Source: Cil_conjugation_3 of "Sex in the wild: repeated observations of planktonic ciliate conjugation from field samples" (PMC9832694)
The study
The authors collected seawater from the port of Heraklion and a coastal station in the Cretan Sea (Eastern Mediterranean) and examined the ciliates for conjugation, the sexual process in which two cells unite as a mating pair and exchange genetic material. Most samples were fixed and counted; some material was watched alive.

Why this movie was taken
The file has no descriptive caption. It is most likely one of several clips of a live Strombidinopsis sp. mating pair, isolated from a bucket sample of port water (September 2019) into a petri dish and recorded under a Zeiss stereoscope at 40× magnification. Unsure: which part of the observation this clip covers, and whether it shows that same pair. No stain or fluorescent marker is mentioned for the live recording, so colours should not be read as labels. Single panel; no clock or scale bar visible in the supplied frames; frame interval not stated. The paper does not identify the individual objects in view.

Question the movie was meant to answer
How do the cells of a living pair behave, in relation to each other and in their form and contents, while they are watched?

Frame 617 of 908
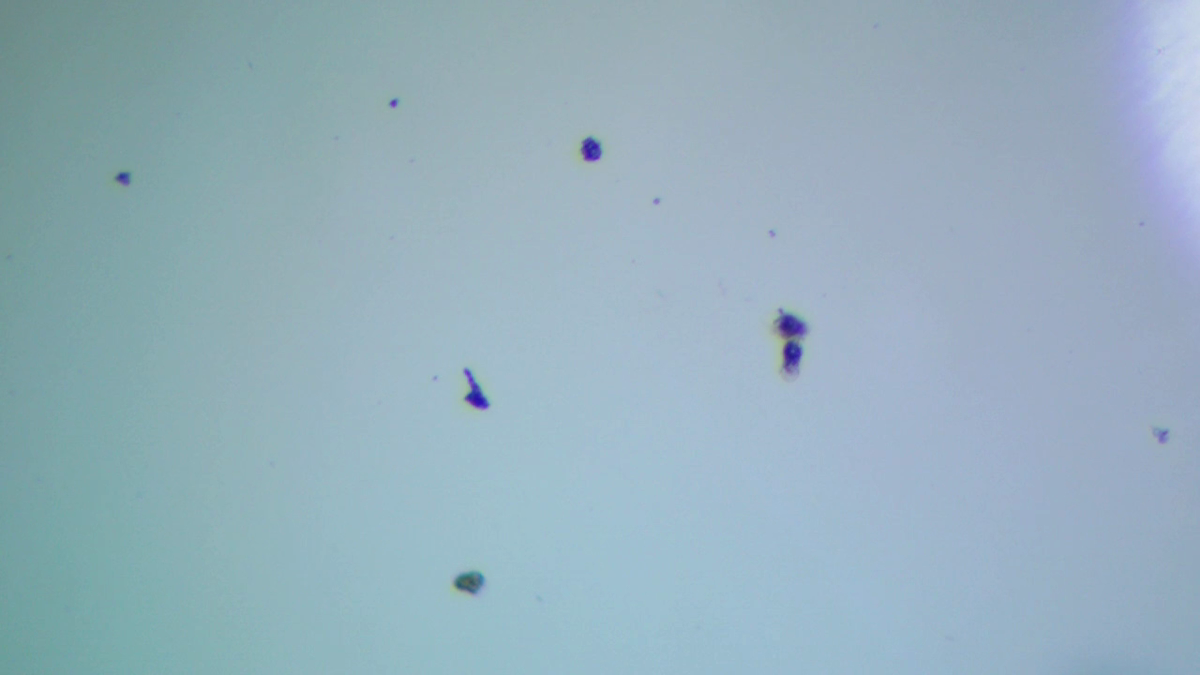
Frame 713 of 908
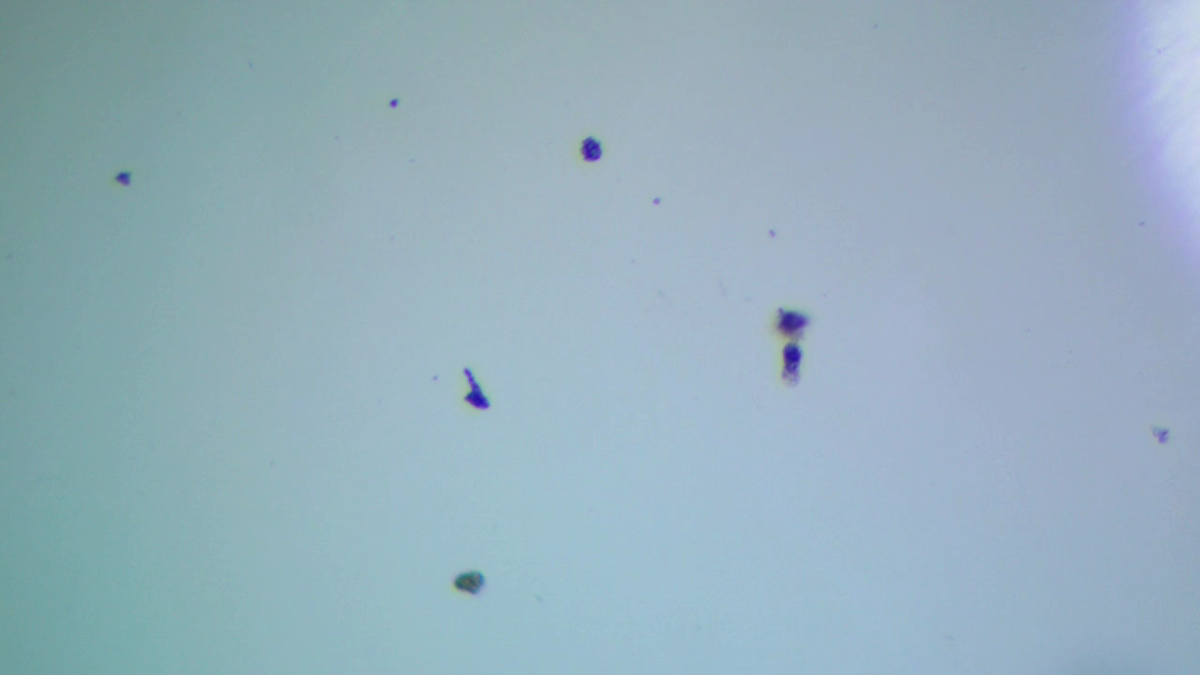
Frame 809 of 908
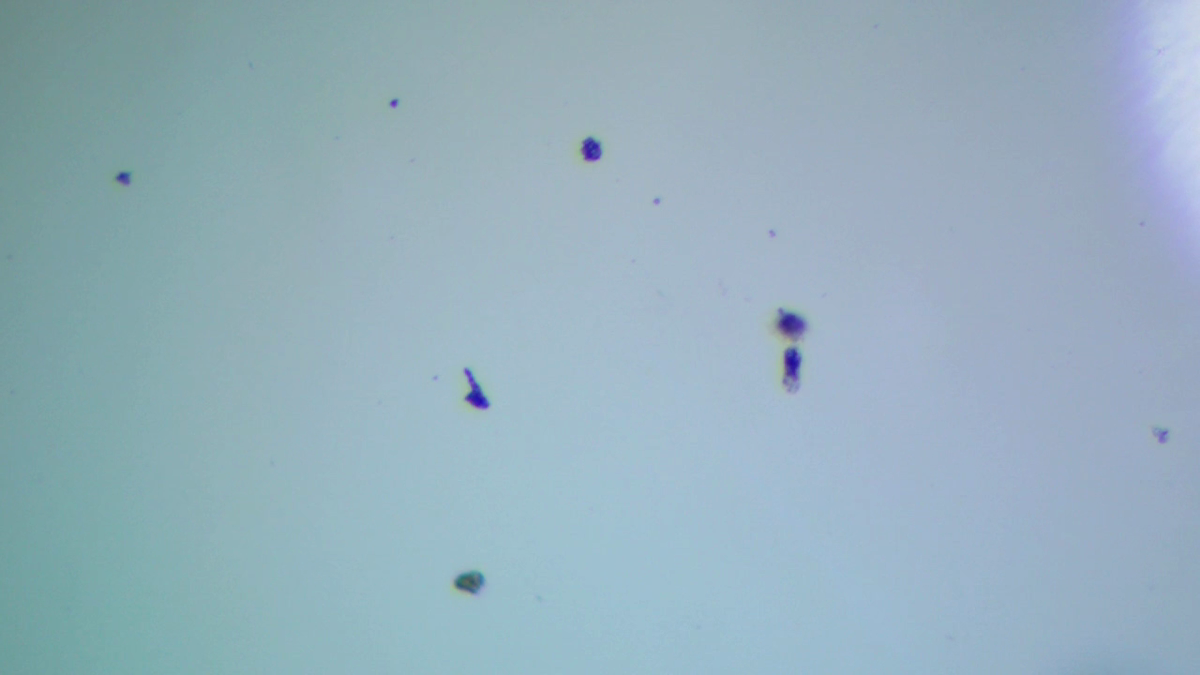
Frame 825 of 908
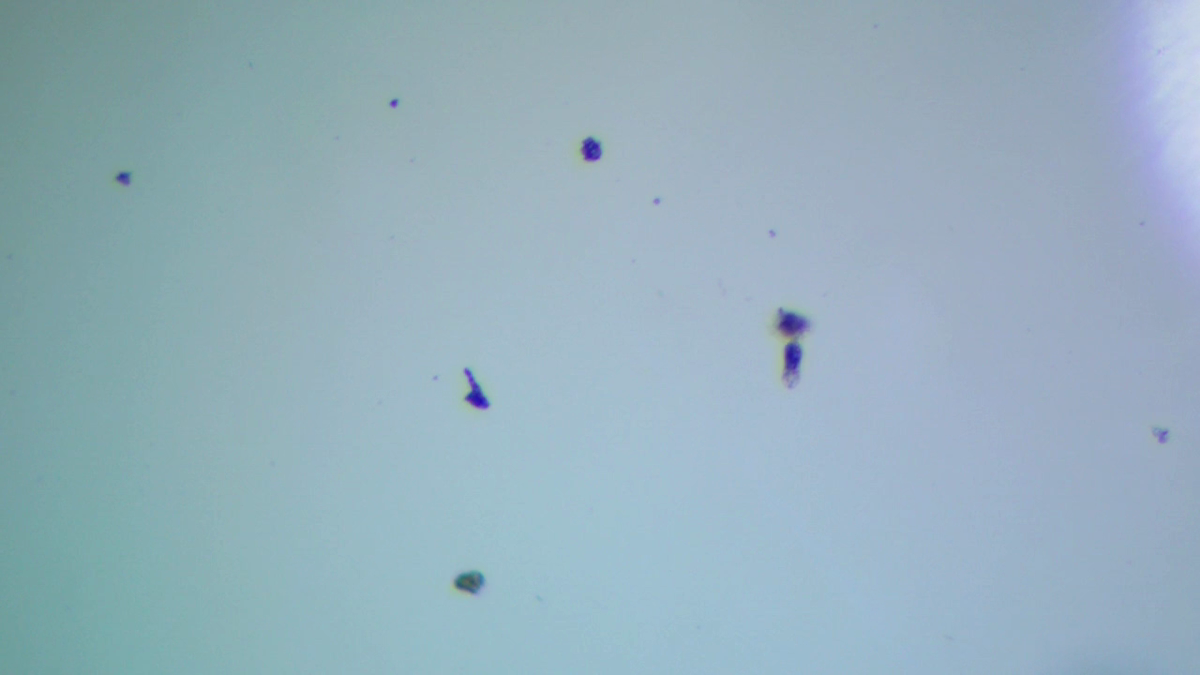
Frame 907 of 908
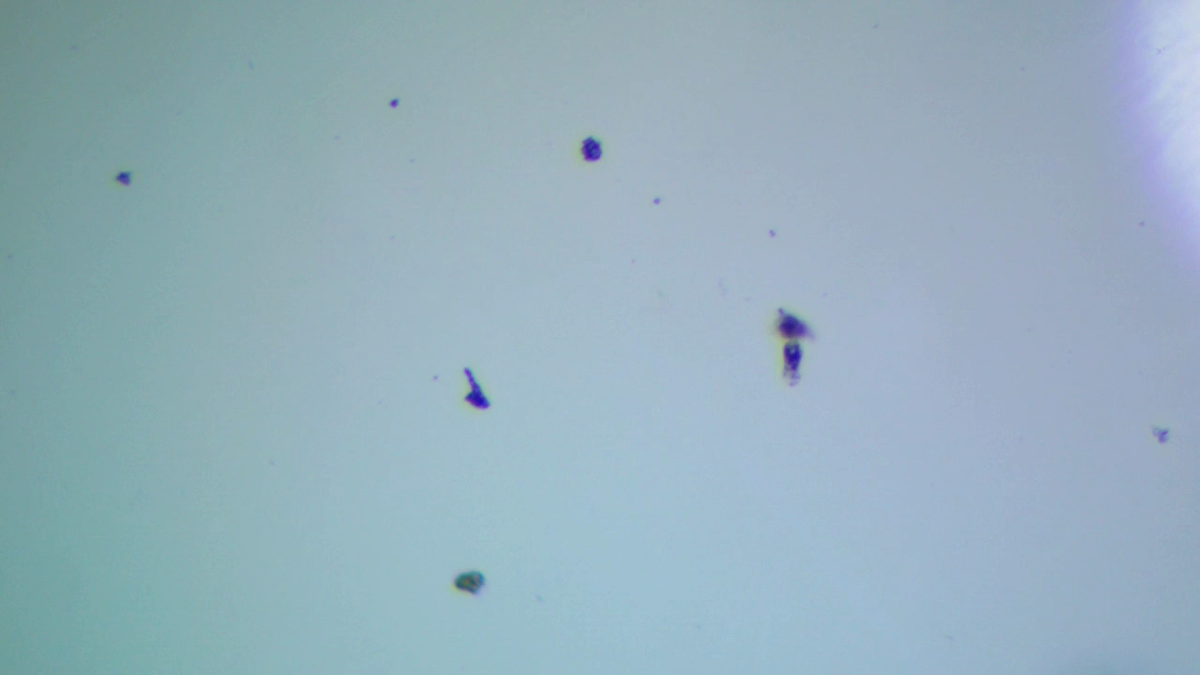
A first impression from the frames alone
The longer member draws slowly away, then recoils quickly without parting from its partner. Seen: the dense centres separate to about 40% more than their earlier spacing by frame 809 while the junction material thins to a haze. Within about a dozen frames the longer member then returns much of the way, its tip and contents moving together, and the haze thickens again. The compact member turns just before the recoil. Inference: the partners are linked by something extensible that stores strain, such as a drawn-out contact zone, membrane strands or mucus. A later clip of the same dish, in which the compact member leaves, makes a failed separation attempt plausible. Known: conjugants are normally held by a specialised junction until exchange ends, and stretch and recoil at this junction is not mentioned in the background. A current or a tilt of the longer member could mimic part of it.

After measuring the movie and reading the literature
Mating ciliate slips from its partner, then returns
Once, in one live mating pair of planktonic ciliates, one cell crept back until the gap to its partner was almost clear and then quickly returned; smaller, slower back-and-forth movements continued after the partner had left, so a stretchy link is possible but not shown.

What cannot be decided comes first: nothing here images the junction, there is one event in one pair, and the frame rate is unknown. The cause is untested.

The event itself is real. Two ciliates, taken to be a mating pair of Strombidinopsis, lie joined near their front ends. From frame 617 the longer cell creeps away. The spacing of the dense centres rises from 26.8 px to 39.4 at frame 809 and 41.7 at 815, then falls to 29.8 by 831, while the gap between them thins and darkens again. Frames are not spliced, drift is small, and a nearby speck is still. The gap at its thinnest is about twice as dark as halo from free cell edges would make it, which suggests but does not prove that material remains. The sharp withdrawal and return is seen in 1 of 3 clips.

Was it a stretched link? The return is the fastest in the clips measured, 7.7 px in 16 frames against at most 4.1 elsewhere. The cell narrows while withdrawn, and in clip 4 a hazy strand joins the cells shortly before the partner leaves. These favour a link. But the decelerating shape expected of recoil depends on the frames chosen: exponential wins in 10 of 15 windows for the centre and 6 of 15 for the tip.

Clip 4 gives a natural control. Once alone, the longer cell still moves out and back, in 2 of 2 centre excursions with a thinning gap, while the haze in front stays nearly fixed. A partner is therefore not needed for movement or for thinning. It may be needed for speed, since neither solo excursion is fast. The paper also says this remaining cell was altered and died, so the control is imperfect.

The longer cell rocks before the event and swings again after it, pointing to active movement. I first took the pause in rocking as the cause. That did not hold: the pause is partial, and in clip 4 the paired cell hardly rocks for 200 frames yet stays put.

I put self-movement at about 45%, a link between partners at 25%, attachment to material stuck on the dish at 18%, tilt at 10% and current at 2%. The source paper describes attachment and final detachment, but not this reversible withdrawal, and nine searches found no match. What is left as new is one measured event, without a mechanism, for one pair.

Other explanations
(a) Strain-storing link between partners, about 25%. For: fastest return measured; narrowing during withdrawal; gap density tracks position (r -0.96 and -0.97); about half the residual gap density is not explained by halo; a hazy strand joins the cells while the partner swings in clip 4, frames 431-457 (1 departure). Against: the exponential test is not robust. Over 15 start/end choices exponential beat line by more than 2 AIC units in 10 of 15 for the centre and 6 of 15 for the tip, with tau from 8 to 126 and 7 to 195 frames. Haze stays when the partner leaves. Swings resume after the return.
(b) Elastic attachment to material stuck on the dish, about 18%. For: haze and fleck stay fixed after departure; at frame 811 the clearest row (about y 344) lies just below where the haze sits in clip 4. Against: no thread resolved; haze position during this event is hidden by the compact cell.
(c) Tilt or focus as main cause, about 10%. For: tip and centre move unequally; the compact cell is elongated in clips 1 and 4, so cells here do tilt. Against: both ends of the longer cell move and it narrows.
(d) Current or stage motion, about 2%. Against: settled specks move under 0.1 px and no particle streaks; few free particles, so a weak current is not strictly tested.

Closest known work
Nearest, opened: PMC9832694, the source: same pair, attachment and final detachment; left over as new is one reversible withdrawal with a fast return. PMC12029339, opened (passages): Tetrahymena loose pairs are broken by agitation, tight pairs resist and share many membrane pores; no withdrawal and return in those passages. PMC12942946, opened (passages): Paramecium caudatum holdfast and paroral unions; no stretch or recoil there. PMC9866912, not opened: Blepharisma pair formation. Nine searches of titles and abstracts found no match; older descriptive papers would be missed.

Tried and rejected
Rejected: splices, dish drift, debris moving in step. Withdrawn: my earlier claim that lapse of rocking lets the cell slip, because clips 1 and 4 show little rocking without such a slip. Withdrawn as evidence: exponential decay from a single window, which depends on the window. Uninformative: the compact-cell turn test (no event above threshold although turns are visible). First crop was misplaced. The top-edge tracker failed where cells overlap in clip 4 and is not used. The tip tracker in clip 1 follows a cell lying obliquely, so its absence of rocking is weaker evidence early in that clip.

